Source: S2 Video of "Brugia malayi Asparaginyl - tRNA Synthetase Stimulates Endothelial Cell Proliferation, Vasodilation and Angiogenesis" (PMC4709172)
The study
The authors test whether the asparaginyl-tRNA synthetase of the filarial worm Brugia malayi (BmAsnRS), a secreted protein that binds interleukin-8 receptors, affects endothelial cells and blood vessels. They use a human endothelial cell line and chick embryos, with VEGF as the positive control and PBS as the negative control.

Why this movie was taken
It is the 10 ng/ml recombinant BmAsnRS condition of a vessel-width assay; companion videos show the control and VEGF. The shell of a fifth-day embryonated chicken egg was cut open to expose the area vasculosa, and a paper disc soaked in the protein was placed directly on the blood vessels. Single panel, colour video, no fluorescent marker; vessels appear darker red on an orange background. The methods describe recording the same field from 0 to 20 min, with widths measured in ImageJ at 0, 5, 10, 15 and 20 min. No clock or scale bar is visible in the first and last frames; the frame interval is not given, and whether playback is accelerated is not stated.

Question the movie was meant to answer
Does the width of the blood vessels change or stay the same during exposure to the protein, and if it changes, when and where?

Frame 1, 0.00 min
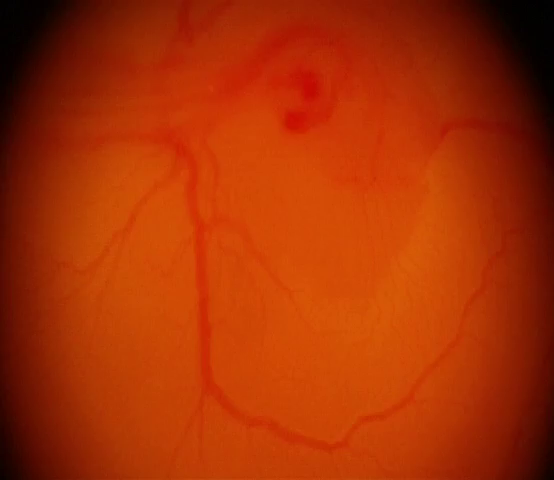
The circulation of a living chick embryo supplies its yolk sac: the heart pumps blood out through vitelline arteries into the area vasculosa, and veins return it. The two dense, blood-filled bodies within the curved embryo are probably heart chambers. Below them, a thick trunk runs over the yolk, then bends into a long, tapering, sinuous vessel, while finer branches leave along its length. I cannot tell artery from vein in one still. Haemoglobin supplies the contrast, so the visible width is that of the blood column rather than the outer wall.

At this age these vessels are endothelial tubes with an immature mural coat. Their calibre depends on pressure, flow and whatever contractile tone the wall has. VEGF is known to relax vessels within minutes, largely through endothelial nitric oxide. The experiment asks whether BmAsnRS, which binds interleukin-8 receptors, also alters calibre. Over 20 minutes, a change would more plausibly reflect tone or filling than endothelial growth.

At this baseline the network is blood-filled, with a continuous trunk and no obvious bleeding or collapsed segment. The straight trunk and its bend are the clearest places to follow width; the faint side branches will be harder to judge. Flow and heartbeat cannot be assessed yet.

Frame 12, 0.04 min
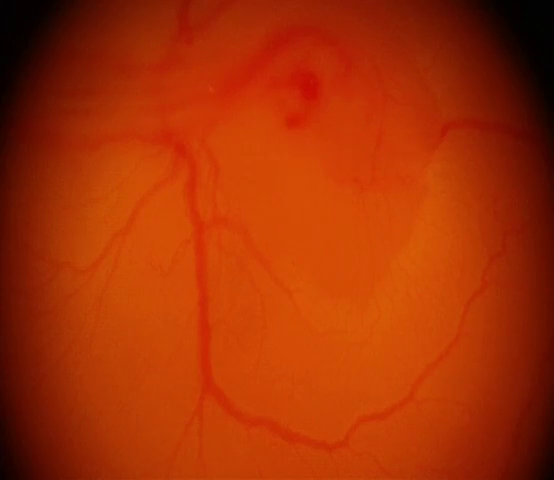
The embryo's heart is probably beating. Of the two blood-filled chambers, the one nearer the trunk has become smaller and paler, while its neighbour stays dense, as expected if one chamber has expelled blood and the other remains filled. This supports the earlier reading of these bodies as heart chambers. Two samples cannot give a rate or rhythm, or show which chamber is atrium and which is ventricle. In other day-5 chick embryos the heart beats several times a second, so these frames probably catch different phases of the cycle.

The trunk and its bend keep essentially the same blood-column width, so the vessel shows no visible dilation or constriction here. A heart at different filling without an obvious calibre change suggests that any pulse-related widening is too small to see. Several fine side branches look clearer, but overall image sharpness also improved, so this is not evidence of vessel opening or sprouting.

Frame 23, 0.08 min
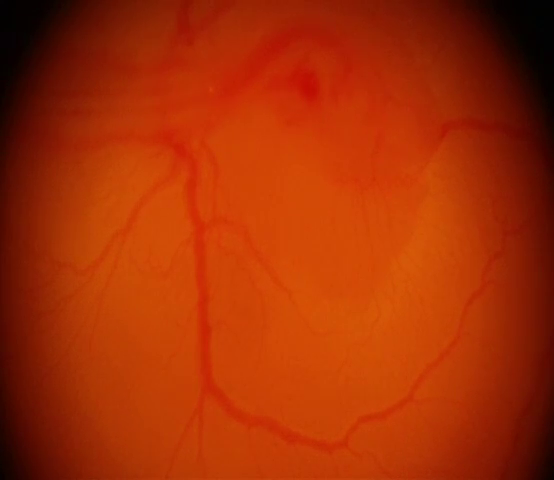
The heart keeps changing its filling while the yolk-sac vessels hold their calibre. The chamber nearer the trunk, already small in the last frame, has now almost lost its dense blood signal, and its neighbour remains filled but looks softer-edged. Emptying during contraction is the simplest explanation, although the embryo rolling or the heart moving out of focus could also hide a chamber. Three samples spaced many beats apart cannot tell repeated beating from a progressive loss of filling, so the decline should not be read as a weakening heart.

The trunk, its bend and the tapering continuation stay continuous and equally wide, so neither wall tone nor distending pressure has shifted enough to alter the blood column visibly. Some fine branches beside the trunk look sharper and others fainter. That mixed pattern fits changing image clarity better than recruitment or closure of small vessels. So far there is no visible vascular response to BmAsnRS.

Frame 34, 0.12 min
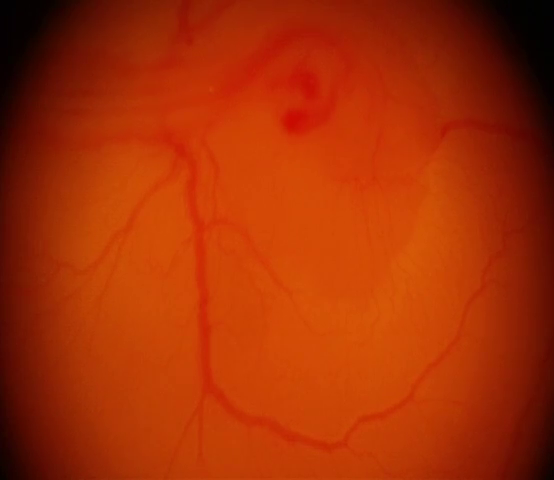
The embryo's heart has refilled, so it is beating and not draining. The chamber nearer the trunk, almost empty of blood signal in the last frame, is again a dense, rounded body. A curved, blood-filled limb now joins it to the tissue beside the upper chamber, as expected of a looped heart tube. This return rules out the progressive loss of filling left open earlier, and with the body axis in the same place, rolling of the embryo is unlikely. Which chamber is the ventricle is still uncertain, and sampling is too sparse for a rate.

The trunk, its bend and the distal vessel keep their blood-column width from the emptied to the refilled state. Any pulse-related stretch is therefore below what can be seen here, and a sustained change in calibre should stand out from it. Fine twigs beside the trunk are fainter, but softened image detail explains this as well as reduced perfusion. The vessels still show no visible response to BmAsnRS.

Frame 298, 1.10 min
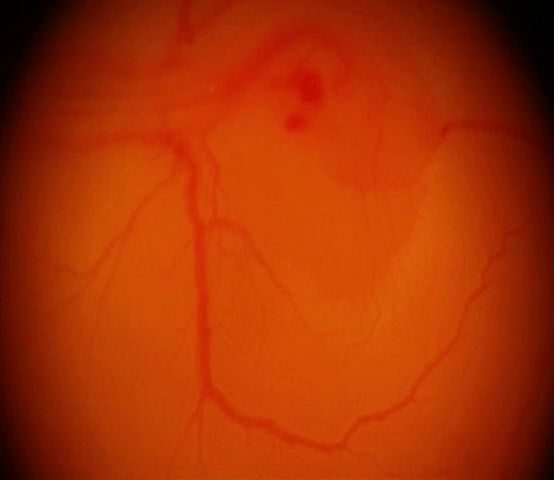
The embryo's heart keeps cycling, then briefly overfills near the end of this minute. For most of the interval the chamber nearer the trunk repeatedly empties and refills, and its curved, blood-filled limb appears and fades with it, so the two probably belong to the same contracting part of the heart loop. The other chamber never loses its blood signal. From about 0.93 to 1.07 min, both chambers, the limb and the inflow side of the upper chamber hold far more blood than in any earlier beat phase. This swelling lasts several seconds, many beats at the usual rate, so it is a bout of congestion and not one phase of the beat. A slower beat with longer filling, or a surge of venous return, could cause it; the frames cannot tell which. The nearly emptying chamber, farther from the body axis, is probably the ventricle and the persistently filled one an atrium.

The trunk, its bend and the distal vessel remain continuous and equally wide, so even this congestion does not visibly distend them. The side branch looks fainter while twigs on the opposite side look clearer, which a focus shift could explain without constriction or recruitment. If labels match elapsed time, a signalling response that takes minutes is still possible.

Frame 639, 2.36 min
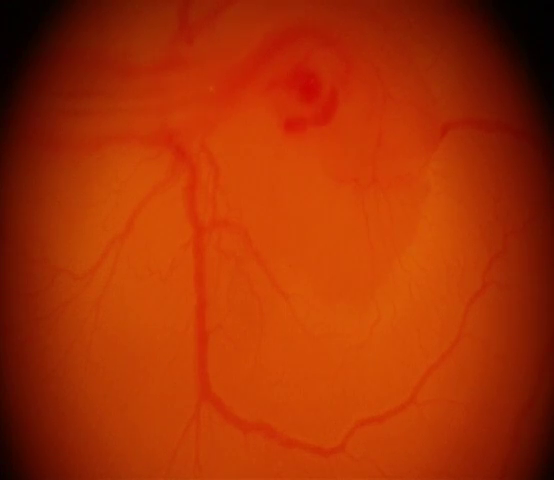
The heart probably moves blood through its loop as a sequence of filling and emptying, and it ends this interval in a second bout of congestion. After the first bout subsides, the lower chamber repeatedly loses nearly all its blood signal and refills. The curved limb fills partly out of step with it: the limb is dense when the chamber is pale, and at other times the chamber is filled with no visible limb. My claim that they appear and fade together is therefore wrong; they are probably successive segments of the loop. The upper chamber is paler when the limb is densest, as expected of an atrium that has just emptied into a ventricle. From about 2.30 min both chambers and the limb are again overfilled together, so the dense state at the end is this second bout and not a challenge to that pairing.

The trunk, bend and distal vessel remain continuous, with no lasting widening or narrowing. The bend has begun to slide away from the embryo, by somewhat less than one vessel width, probably as the soft membrane moves. Several twigs look clearer, but image clarity varies too, so recruitment is not shown. By the labelled 2.4 min, BmAsnRS has produced no visible change in calibre.

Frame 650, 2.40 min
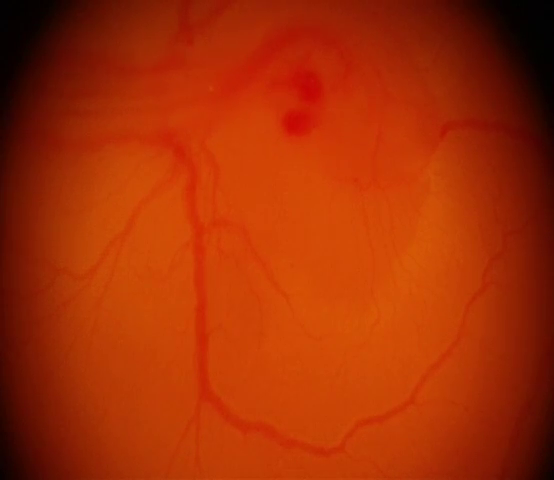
The embryo's heart stays overfilled while its parts exchange blood, so it is still beating during this bout of congestion. The limb, dense in the last frame, has lost its blood signal, and the lower chamber has gone from small and elongated to large and round. The upper chamber stays dense throughout. The limb and lower chamber filling in turn argues against complete arrest, although the beat could be slower than usual.

This change weakens my earlier naming of the lower chamber as the ventricle: the limb could be the ventricle, emptying while atrial chambers fill, though it could also be an outflow segment. At a normal rate several beats separate the frames, so blood cannot be traced from one part to another.

The trunk, bend and distal vessel keep their blood-column width despite this shift. Fine twigs below the embryo look slightly clearer and those beside the trunk fainter, as changing focus would produce. BmAsnRS still shows no visible effect on calibre.

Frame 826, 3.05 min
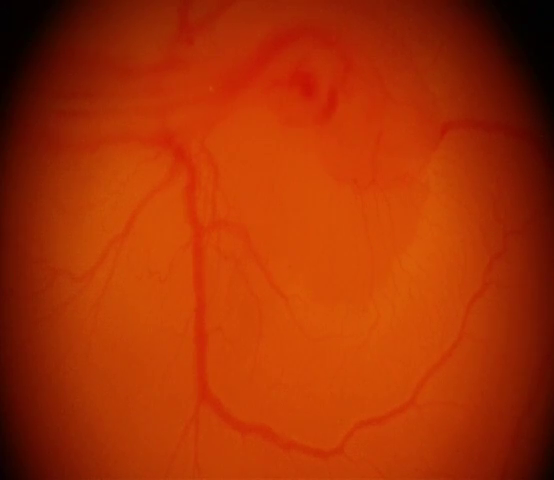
The embryo's heart comes out of its congestion and returns to ordinary cycling while the yolk-sac vessels hold their calibre. All compartments are still swollen just after the last frame, and by about 2.5 min the chambers are back to smaller fillings, so a bout lasts about ten seconds and resolves by itself. In the ordinary cycle the limb is densest when the lower chamber has lost most of its blood, and in an intermediate phase the limb fills while the lower chamber still holds a remnant. In another phase both are nearly empty, so blood is not merely shifting between them. The simplest reading is a ventricle (lower chamber) emptying through an outflow segment (limb), then refilling. This tips the balance back from my last suggestion, although sampling across many beats may scramble the order. The upper chamber never empties, fitting an atrium, but it is paler whenever the limb is densest, which this scheme does not readily explain.

The trunk, bend and distal vessel stay equally wide. Tortuous twigs beside the trunk look clearer; better focus explains that as well as increased filling. By the labelled 3 min, BmAsnRS has caused no visible dilation or constriction.

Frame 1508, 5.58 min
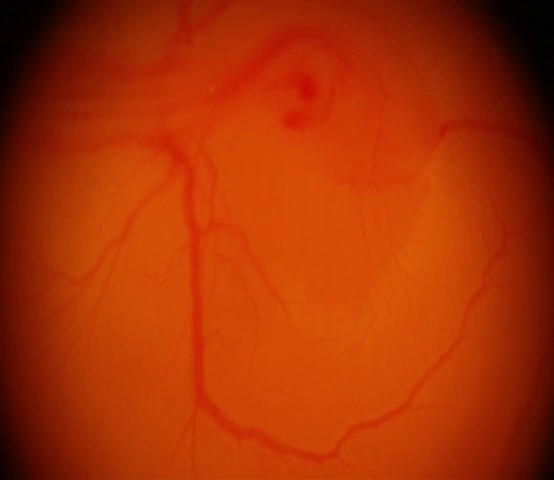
The yolk-sac vessels show no dilation past the labelled 5 minutes, the first planned measurement after baseline, but their blood signal is starting to rise. The trunk measures about 4% narrower than in the first minute and about 4% longer, as the membrane carries the bend roughly one and a half vessel widths from where it began. Stretch or sharper focus could account for that slight narrowing. The bend and distal vessel differ by about 1%. In all of them the blood column absorbs about 6–9% more light, the first hint of greater filling. No soaked disc is evident in view, so I cannot say which segment receives most protein.

The heart congests twice more, near 3.4 and 4.6 min, with both chambers and the limb swollen for several seconds before ordinary cycling resumes. These recurring bouts look like a feature of this embryo's circulation, such as intermittent slowing or surges of venous return; nothing here ties them to BmAsnRS. In the ordinary cycle the limb is densest while the upper chamber is paler. I called that paling hard to explain; an atrium that has just contracted, while the ventricle ejects into the limb, could account for it. Sparse sampling keeps this order tentative.

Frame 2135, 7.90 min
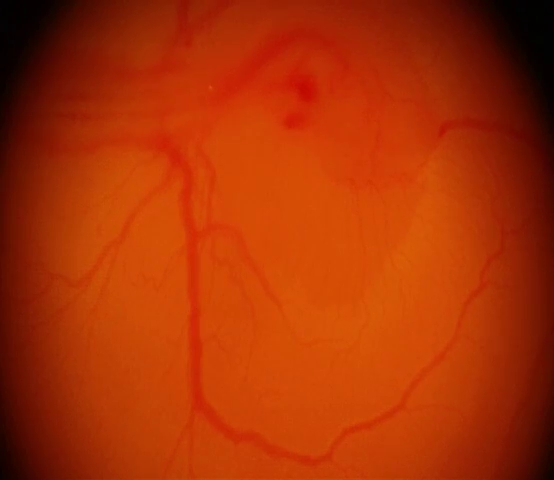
The yolk-sac vessels are filling with more blood, and the stretch just beyond the bend may be starting to widen. By nearly 8 labelled minutes the blood signal is about 10% stronger in the trunk and bend than in the first minute, and about 15–18% stronger in the distal vessel and side branch. The stretch beyond the bend measures roughly 4% wider, while the trunk is still 2–3% narrower than at the start. Pure blurring would weaken the signal, so it does not explain both changes; more filling or slight relaxation would. The bend has now slid about two vessel widths from its starting place, so changing membrane tension is another possible cause.

The heart keeps cycling, with further bouts of congestion near 5.9, 7.0 and 7.5 min. In one ordinary phase, the lower chamber and limb form a single continuous blood-filled band while the upper chamber is paler. This supports their being successive parts of one tube and fits a ventricle starting to eject into its outflow. In other phases the limb alone is dense, or both are nearly empty with the upper chamber full, matching later ejection and atrial refilling. The order remains inferred. Because central filling is not constant, a vessel change cannot be assigned to wall tone alone.

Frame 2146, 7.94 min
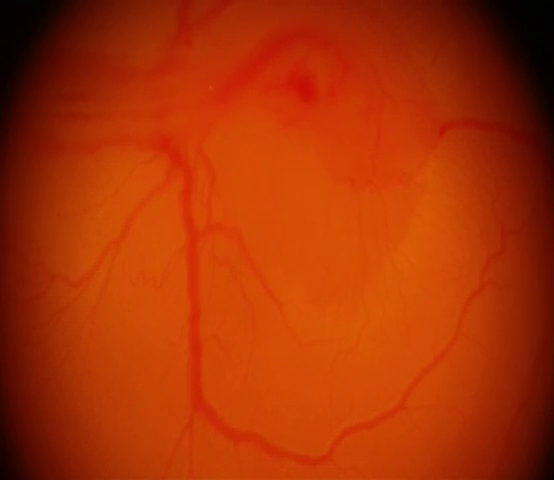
The embryo's heart goes from two filled chambers to one, while the yolk-sac vessels keep their calibre. The lower chamber loses its dense blood signal and the upper one stays full. A small, faint patch of blood appears on the far side of the upper chamber, probably in the distal end of the limb. This fits a ventricle that has finished ejecting, with the last blood leaving through the outflow as the atrium refills. The patch is weak, however, and could instead be a neighbouring vessel coming into focus, so it adds only modest support for that order.

The trunk, its bend and the distal vessel keep the same blood-column width whether the lower chamber is full or empty, so ejection still produces no visible pulse in calibre. The coiled twigs beside the trunk look crisper, as do other fine vessels, which suggests better focus and not recruitment. Two seconds are too short to show the slow filling seen over the preceding minutes, so this pair neither supports nor weakens it.

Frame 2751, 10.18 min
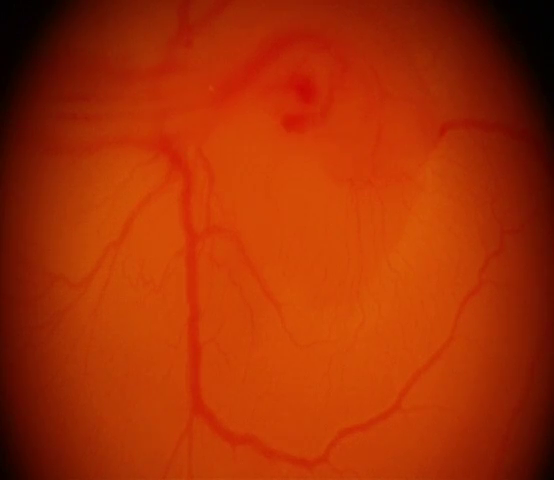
The yolk-sac vessels pass the labelled 10-minute point visibly fuller. Compared with the first minute, the blood signal is about 17% stronger in the trunk and 20–27% stronger beyond the bend, in the distal vessel and in the side branch. Width changes less and not evenly: the stretch beyond the bend is about 4% wider, while the trunk and the more distal vessel are within 1% of their starting width. A stronger signal at a nearly unchanged width suggests a deeper blood column or more red cells within it. Partial relaxation under BmAsnRS, greater filling pressure or altered membrane tension could each contribute. The bend has moved more than two vessel widths, and the embryo itself has begun to shift slightly the same way.

The heart congests again at about 9.5–9.6 min and then recovers. Otherwise it alternates between a paler upper chamber with a blood-filled lower chamber and limb, and a dense upper chamber with the others nearly empty. This fits an atrium emptying into a ventricle, then refilling while the ventricle empties. The lower chamber and limb repeatedly form one continuous band, so they could both belong to a U-shaped ventricle; my outflow label for the limb is less secure. At the end, a faint limb curves up from the filled lower chamber, making the earlier weak patch more likely part of this loop.

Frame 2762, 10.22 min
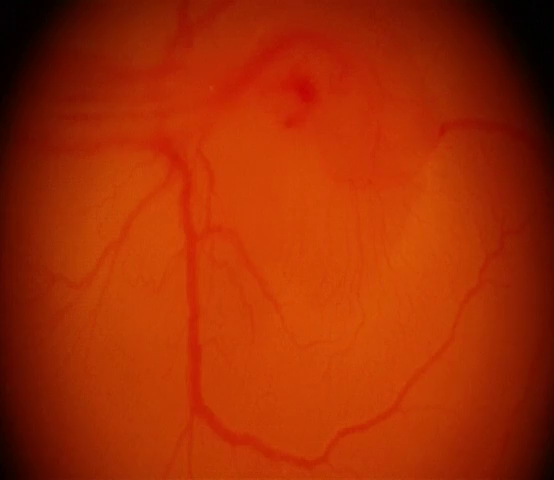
The heart's two rounded chambers appear to connect directly, while the yolk-sac vessels keep their calibre. The lower chamber has shrunk from a full, round body to a narrow oblique strand that runs up into the dense upper chamber, and the faint limb has lost its blood signal. The strand could be blood in the atrioventricular passage as a nearly empty ventricle starts to refill. It could also be a contracted ventricle lying over part of the atrium, since the view is a projection through the embryo. Either reading fits the atrium–ventricle pairing, but the frames are many beats apart, so the direction of flow is not shown.

The trunk, its bend and the distal vessel do not change width over these two seconds. Twigs beside the trunk are fainter while fine vessels below the embryo stay visible, which points to focus rather than altered perfusion. The slow rise in vessel filling cannot be judged over so short a step.

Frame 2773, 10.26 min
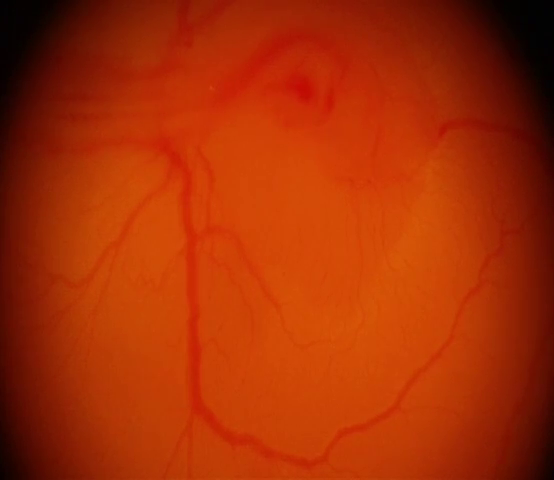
The embryo's heart has moved from a phase with a strand of blood between its two chambers to one with blood in the curved limb, while the yolk-sac vessels keep their calibre. The lower chamber is now only a faint trace, the limb holds a dense column, and the upper chamber stays filled, though slightly softer. A ventricle that has ejected into its outflow while the atrium refills would look like this, but the limb could still be the far arm of a U-shaped ventricle. The strand's disappearance with the lower chamber's blood fits a transient blood-filled passage or a contracted ventricle, so it does not separate those readings.

The trunk, its bend and the distal vessel show no widening or narrowing across this change. Fine vessels below the embryo fade in some places and sharpen in others, as a focus shift would cause, so altered perfusion of the twigs is not shown. The larger vessels stay as full as they had become by 10 minutes, which this brief step cannot explain.

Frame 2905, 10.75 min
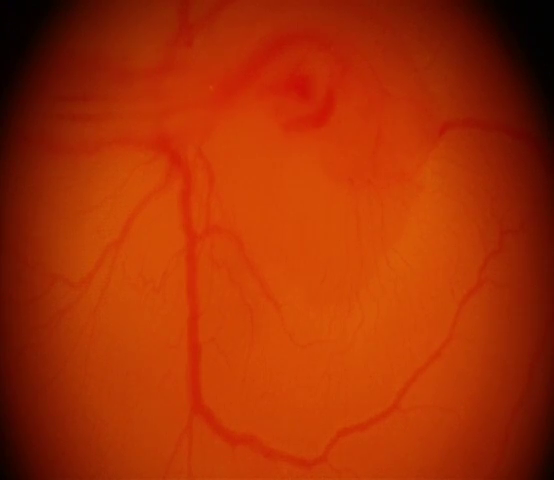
The heart passes through another bout of congestion, at about 10.4–10.5 min, with both chambers, limb and inflow side swollen before ordinary cycling returns. Around it, the lower chamber and limb fill as neighbouring segments of one tube. The lower chamber is caught as a small remnant and as a round body with the limb empty, then joined to a filling limb, and finally as a thin band running into a dense limb. Arranged as one beat, these states fit blood entering the lower chamber and moving into the limb as the chamber empties. The same states could run in reverse, though, and they come from different beats. The earlier strand to the upper chamber favours the forward order. Whether the limb is outflow or the far arm of the ventricle stays open. The upper chamber is again palest when the limb is dense.

The trunk, bend and distal vessel stay as wide and as full as they had become, so the bout adds no visible lasting dilation. Twigs on both sides of the trunk look crisper, probably from sharper focus.

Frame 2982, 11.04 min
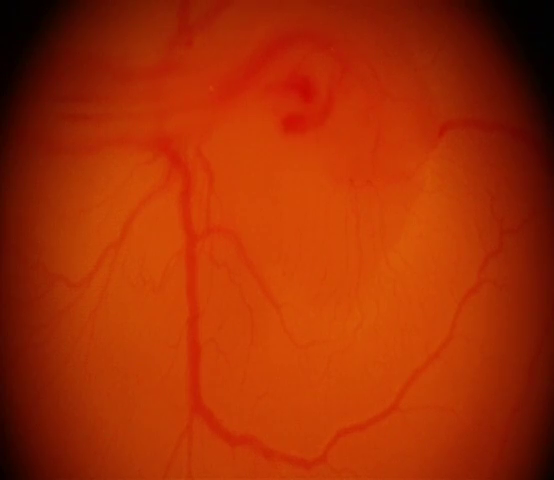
The embryo's heart is probably beating with a steady rhythm while the yolk-sac vessels stay fuller than at the start. Similar filling states return about every third sample, shifting slightly each time, as a regular beat sampled sparsely would appear. In one such series, the lower chamber goes from a thin band leading into a dense limb, to a thicker band, to a full round body with only a faint limb. A second series goes from an almost empty chamber with a faint limb to a denser distal limb. If the sampling slips backward through the beat, both fit blood leaving the lower chamber through the limb, the order I favoured. A forward slip would reverse that order, so direction and rate remain unknown.

Nothing further happens to the vessels in these few seconds, but by the labelled 11 minutes the stretch beyond the bend is about 6% wider than in the first minute and its blood signal about 25% stronger. The trunk has kept its starting width while its signal is about 16% stronger. BmAsnRS may therefore be accompanied by a small, regional dilation, though filling and membrane tension have changed too.

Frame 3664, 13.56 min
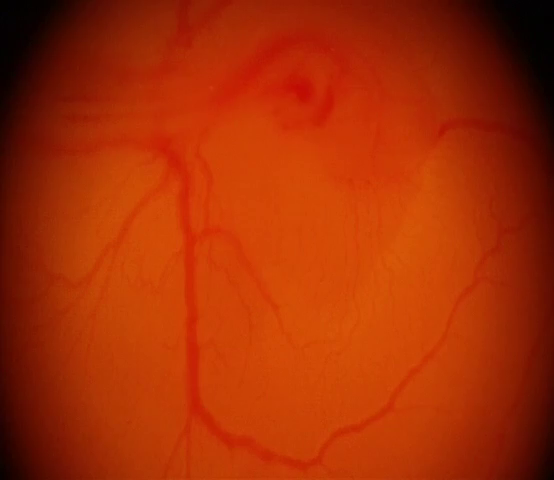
The yolk-sac vessels have gained more blood and widened in one region by nearly 14 labelled minutes. The stretch beyond the bend is now about 9% wider than in the first minute, and its blood signal is over a third stronger. The trunk feeding or draining it has not widened, yet its signal is about 22% stronger; the more distal vessel is about 2% wider with a signal 30% stronger. The large band arching over the heart does not darken in parallel, so a general change in image contrast is unlikely. A slow relaxation under BmAsnRS would fit, but so would rising filling pressure, and the bend has been carried more than two and a half vessel widths.

The heart congests near 11.2 and 12.9–13.0 min and recovers each time. Between bouts it still fills strongly: the lower chamber goes from round and full to a remnant, gives way to a dense limb, returns as a remnant and refills, as a steady beat sampled sparsely would appear. The remnant appears with an empty limb and dense upper chamber on both sides of the limb-filled phase, so the simple lower-chamber-to-limb order I favoured is less secure; sampled states from different beats cannot show flow direction.

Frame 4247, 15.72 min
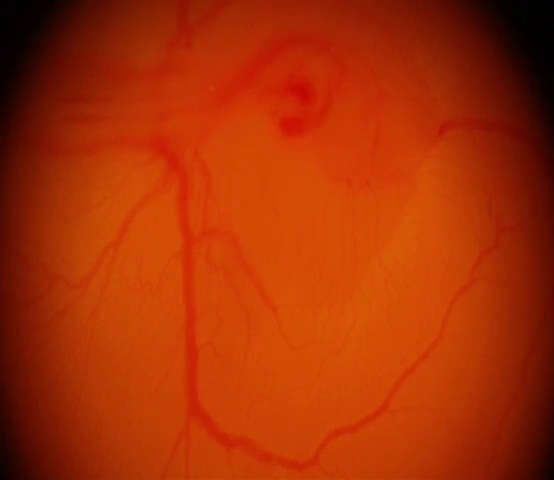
The yolk-sac vessels pass the labelled 15-minute point with their filling levelling off. The stretch beyond the bend remains about 8% wider than in the first minute with a blood signal about 40% stronger, and the trunk keeps its starting width with a signal about 23% stronger. Most of the change was therefore in place before 15 minutes, which is more like a limited, slow response than a continuing dilation. Whether BmAsnRS, filling pressure or membrane tension sets it cannot be read from this embryo alone. The twigs beside the trunk are clearer in places and fainter in others, so recruitment is not shown.

The heart congests twice in close succession, at about 14.7–14.9 and 15.3–15.4 min. A small patch of blood sits in the distal limb both when the lower chamber is nearly empty and when it is round and refilled beneath a large, dense upper chamber. Blood held apart from the lower chamber in this way modestly favours the limb's far end being outflow, rather than one continuous ventricular cavity. Sparse sampling still hides flow direction. Strong filling shows that the heart has not failed, but repeated congestion means that pumping is not uniform either.

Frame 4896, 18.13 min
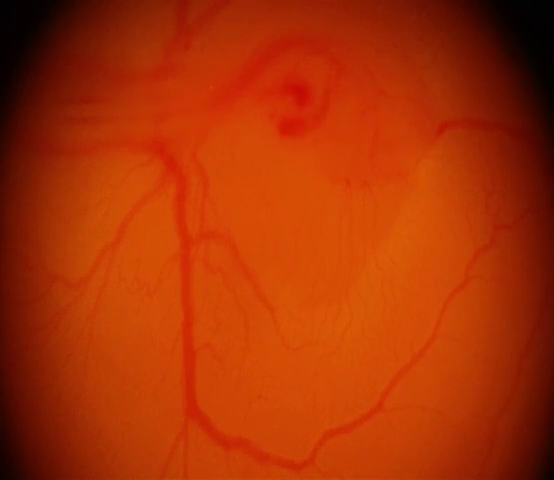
The yolk-sac vessels stay fuller, and the stretch beyond the bend stays wider, by the labelled 18 minutes. That stretch is about 10% wider than in the first minute, with its blood signal still nearly 40% stronger. The trunk is within 2% of its starting width and its signal has eased slightly, so the widening remains regional. If BmAsnRS is relaxing the wall, the effect is small and sustained; altered filling or tension remains an alternative. The vessels keep sliding with their soft membrane. The coiled twigs beside the trunk and fine vessels below the embryo look crisper, which focus explains without recruitment.

The heart congests once more near 15.9–16.0 min, then cycles regularly. The lower chamber goes from full to a shrinking remnant, then a trace, and refills with the limb still faint before limb and chamber form one continuous band. This order again fits filling of the lower chamber followed by passage into the limb, although the states come from different beats. The continuous band weakens my last argument for separate outflow, so a single U-shaped ventricle remains possible. The upper chamber stays filled throughout, as expected of an atrium still receiving blood.

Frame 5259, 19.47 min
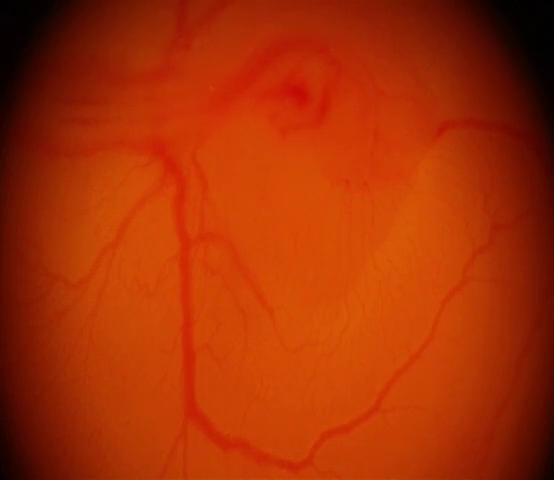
The yolk-sac vessels reach the labelled 19.5 minutes, nearly the end of the planned exposure, still fuller than at the start and without further clear change. The stretch beyond the bend stays about 10% wider than in the first minute, the more distal vessel about 6% wider, and the trunk within 2% of its starting width. With no disc in view, the dose reaching these segments is uncertain, so this pattern cannot be matched to exposure.

The heart congests once, at about 18.9 min, and recovers. Before and after that bout the lower chamber shrinks to a remnant with the limb empty and refills with the limb, and finally thins to a strand leading into a dense limb. The upper chamber stays filled. States three samples apart change in opposite directions, from dense limb to full chamber and from full chamber to dense limb. A regular beat whose rate shifts at the bout would do this, so the steady rhythm I proposed holds between bouts and not across them. Flow direction stays unresolved.

